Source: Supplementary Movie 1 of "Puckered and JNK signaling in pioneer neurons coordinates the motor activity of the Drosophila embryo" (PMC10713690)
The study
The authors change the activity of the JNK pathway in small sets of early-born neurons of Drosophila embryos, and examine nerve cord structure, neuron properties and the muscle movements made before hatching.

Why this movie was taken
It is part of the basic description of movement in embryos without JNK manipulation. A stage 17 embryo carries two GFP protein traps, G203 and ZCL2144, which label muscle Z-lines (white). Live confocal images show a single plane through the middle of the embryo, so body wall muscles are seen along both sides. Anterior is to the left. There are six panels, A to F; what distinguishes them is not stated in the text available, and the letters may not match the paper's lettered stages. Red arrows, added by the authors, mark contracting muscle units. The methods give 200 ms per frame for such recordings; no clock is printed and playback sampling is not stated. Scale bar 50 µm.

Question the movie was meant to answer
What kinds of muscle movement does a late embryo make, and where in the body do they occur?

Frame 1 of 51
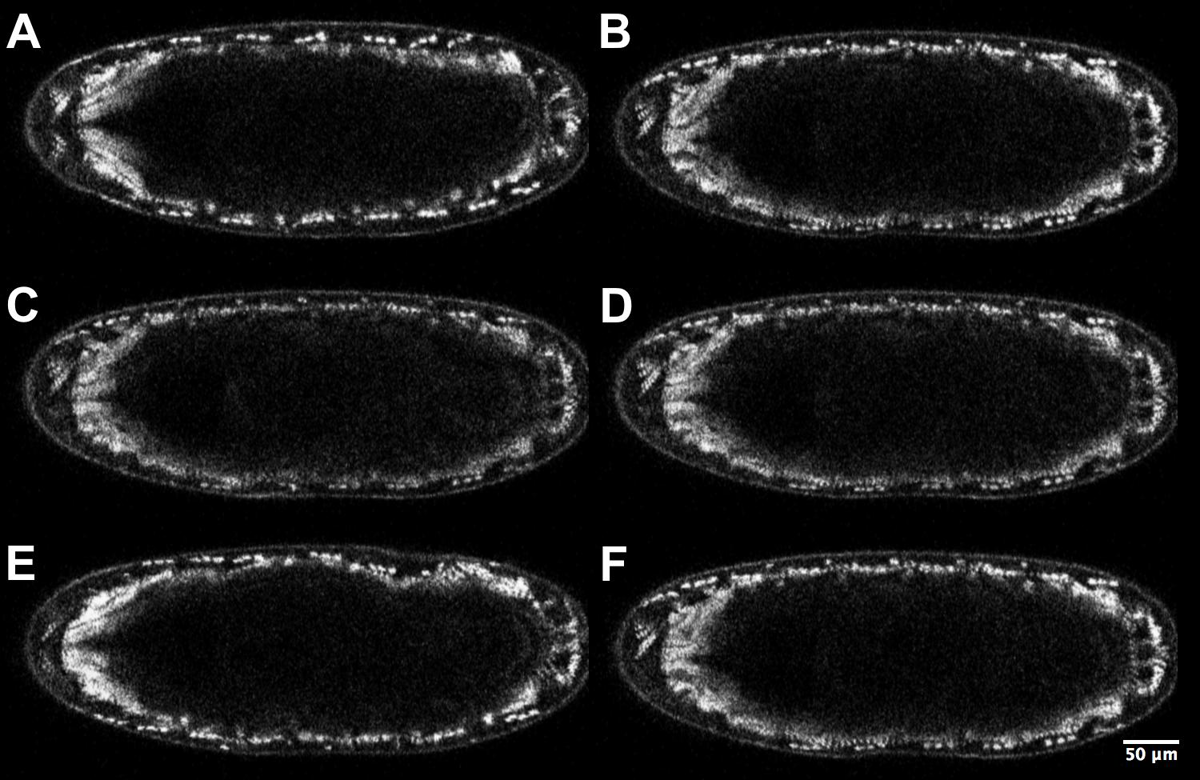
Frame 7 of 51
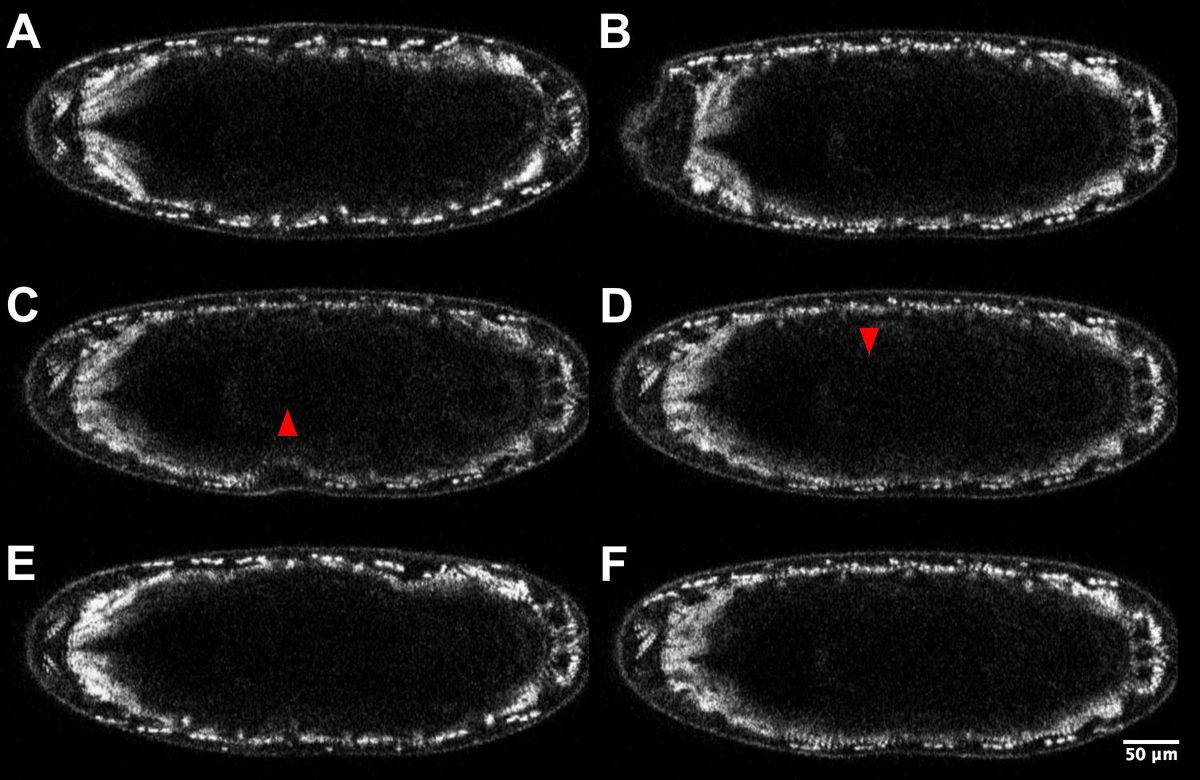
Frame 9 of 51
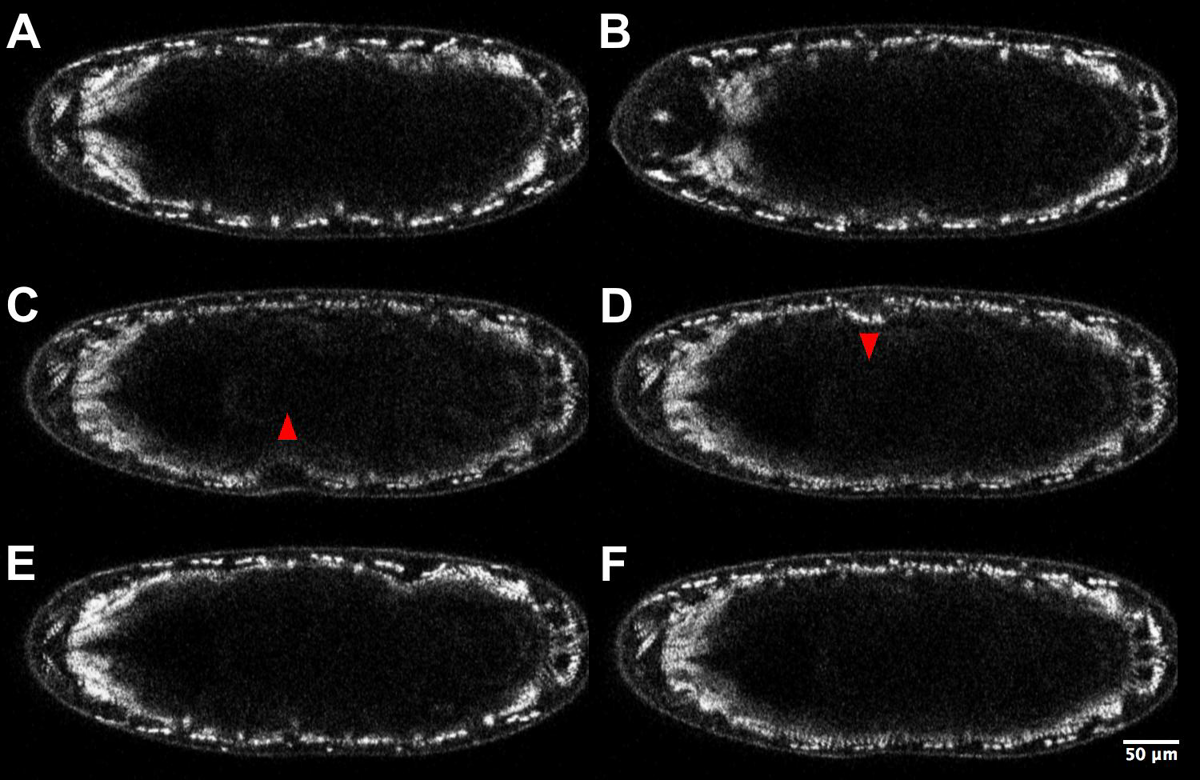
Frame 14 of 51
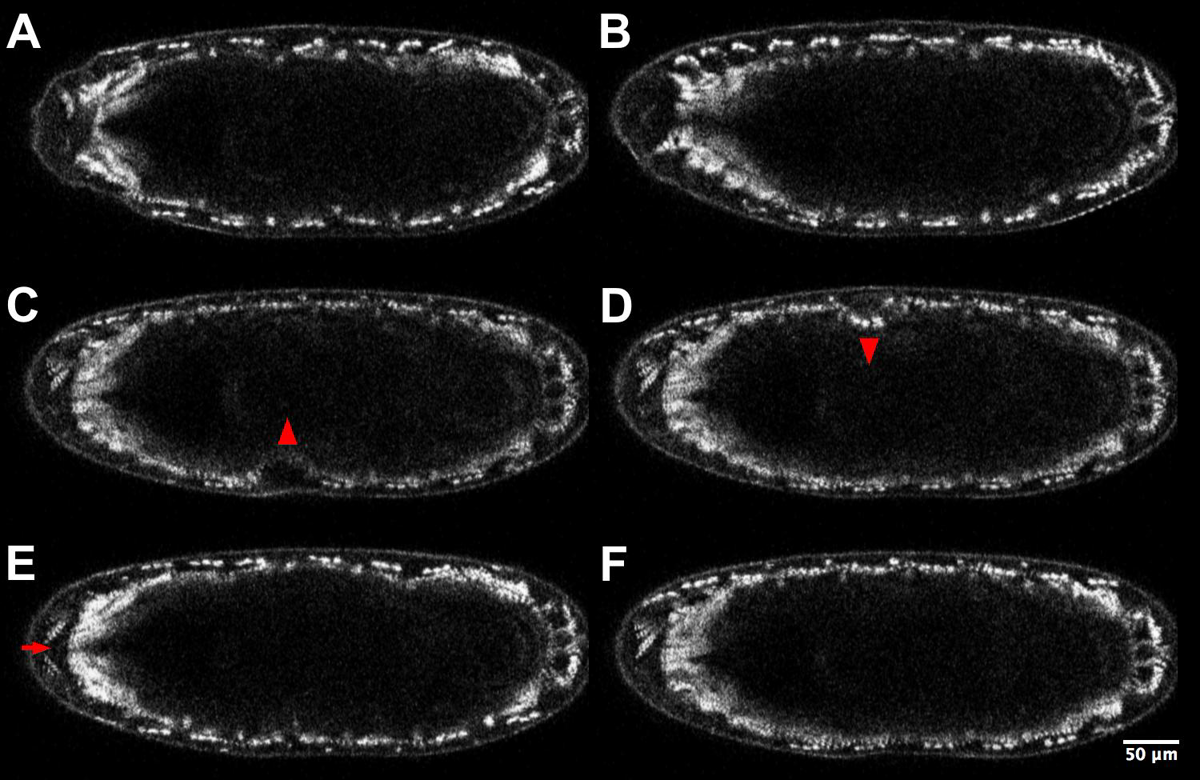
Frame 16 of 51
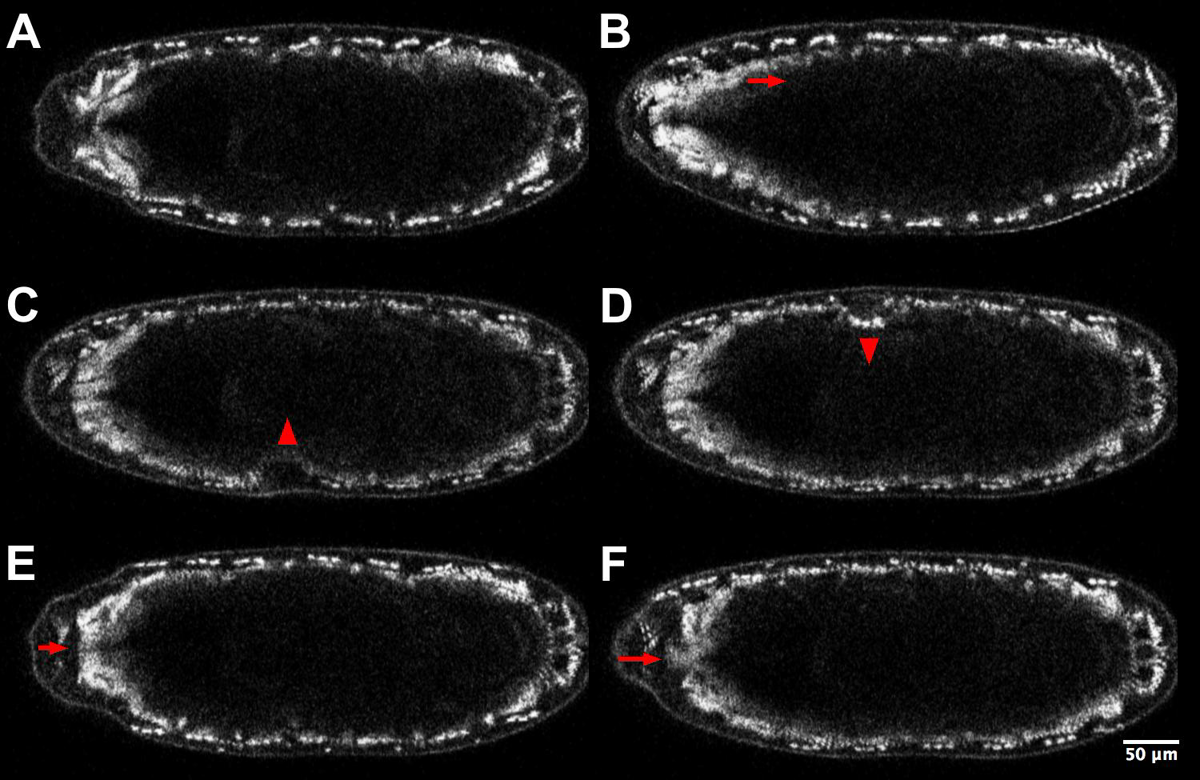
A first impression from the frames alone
The gut may move with the head and opposite to the body wall (visceral piston). Seen, near the noise limit: a faint band seems to shift tailward by roughly 15-20 µm when the head retracts at frames 7-8, while trunk muscle slides headward. It lies farther headward than at frame 1 at about frames 23-30, while the head is protruded and trunk blocks are carried tailward. It is again farther back by about frames 43-46, after the second retraction. Established: the foregut ties the gut to the head, and in crawling larvae head, tail and gut can move ahead of the body wall wave. Inference: the embryo may already use the gut as an inner mass moving against the wall, here also during a tailward wave. The notes call the band visceral muscle but do not track it.

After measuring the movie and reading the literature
Embryo gut slides opposite to nearby body wall
In one fly embryo still inside its eggshell, the front of the gut slid roughly 5-35 micrometres back and forth, opposite to the nearby body wall in 7 of 9 tracked movements and with the head in 7 of 9.

The deciding tests cannot be run here: volume imaging of the gut, more embryos, and an experiment that separates head pull from wall movement. What follows is one plane of apparently one embryo.

The first reader suspected that a faint curved band inside panel B shifts along the body. It does. A double-walled, D-shaped outline marks the front of the gut region. It jumps 15-17 µm tailward as the head retracts at frames 7-8, leaves the plane, reappears at frame 20, slides about 20 µm headward by frame 28 while a contraction wave carries the trunk tailward, and returns by frame 43. Template matching confirms the return at about 24 µm with almost no sideways shift. In three nearly still panels the measurement varies by only 0.7-1.0 µm.

Across panels A, B and E, I counted nine tracked shifts. The gut front moved opposite to the anterior body wall in 7 of 9, with a nearly still wall in the other 2, and never with the wall. It moved with the head in 7 of 9, with a nearly still head in the other 2. So both halves of the reader's observation hold about equally by count. Windowed correlations favour the wall (-0.66 to -0.98) over the head (-0.20 to 0.96), but these are few, slow events, so that is a hint only.

Several measurements go against a simple piston. Over the whole of panel B one side of the anterior wall correlates only at -0.33. Middle and rear wall correlate weakly, and in one window positively (+0.76). In B 43-51 the head advances while the gut stays put. In panel F a small head movement coincides with a 2-3 µm gut shift the other way.

The cause is untested. I infer passive displacement in a closed eggshell plus foregut tethering. The chief rival is other gut surfaces entering the plane: the band vanishes in B 9-19 and A 26-32, so shifts next to these gaps are less secure. Constant shape in B 22-51 argues against it there. Nothing shows that the embryo 'uses' the gut.

No gut movement was found in the source text, Fig. 1, Supplementary Fig. 1 or the review file. The nearest paper opened, PMC10409504, describes mass moving in a pistoning phase of larval crawling. What is left as new is a direct gut track before hatching, in waves of both directions: a new case of a known kind.

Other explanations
(1) Different gut loops or a slanted surface entering the single plane. For: band lost in B 9-19 and A about 26-32; brightness varies greatly; template sideways shift up to 9 µm in A. Against: in B 22-51 the shape and wall spacing stay similar while position changes by over 30 px and returns. Not excluded for shifts on either side of a blackout (B 7-8, A 33). Probability 0.2 as main cause.
(2) Head pull through the foregut as the main driver. For: 7 of 9 shifts go with the head; r 0.96 in B 1-8 and 0.91 in A 33-51. Against: r -0.20 in B 20-37, 0.25 in B 38-51; gut moves about 20 µm in B 20-28 with a nearly still head edge; F 15-18 opposite. Probability 0.3, overlapping with the main explanation.
(3) Active gut contraction: spacing shows no clear trend with position; not directly tested; 0.05.
(4) Drift, noise or display: against, 0.7-1.0 µm SD in three still panels and opposite motions within one frame; below 0.03.

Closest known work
Nearest opened: PMC10409504 (by keyword). It says, citing Heckscher et al. 2012, that in crawling larvae the centre of mass moves mainly in the pistoning phase, during head extension and tail contraction. Same: inner mass moves out of step with the wall wave. Left as new: a direct track of the gut front, before hatching, in waves of both directions; in one embryo.
PMC9199175 (by keyword): piston and wave phases with coupled head and tail; no gut passage returned.
PMC3631234 (by keyword): peristalsis maturing in late embryos; no gut motion found.
PMC3156121 (by keyword): no match for gut or viscera.
Not opened: Heckscher et al. 2012 (gut in larval piston phase) and Simon et al. 2010 (caterpillar visceral pistoning), both memory only; guessed ids unavailable. Crisp et al. 2008 on embryo movement also unread. Nine searches gave no embryonic gut countermotion.

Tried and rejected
My first reading, that the wall is clearly the better predictor, is withdrawn: by event count head and wall tie at 7 of 9. 'Opposite in every event' is also withdrawn, since the wall was nearly still in 2 of 9. The first 'midline' kymograph covered ventral-side wall; corrected in a check. Brightest-peak tracking failed when the band left the plane, so the dark-to-grey edge with a signal filter was used. Rear interior edge tracking jumped between structures, so whole-gut motion is not claimed. Panel E after about frame 28 is untrackable. Movie 2 gave no usable front gut wall.

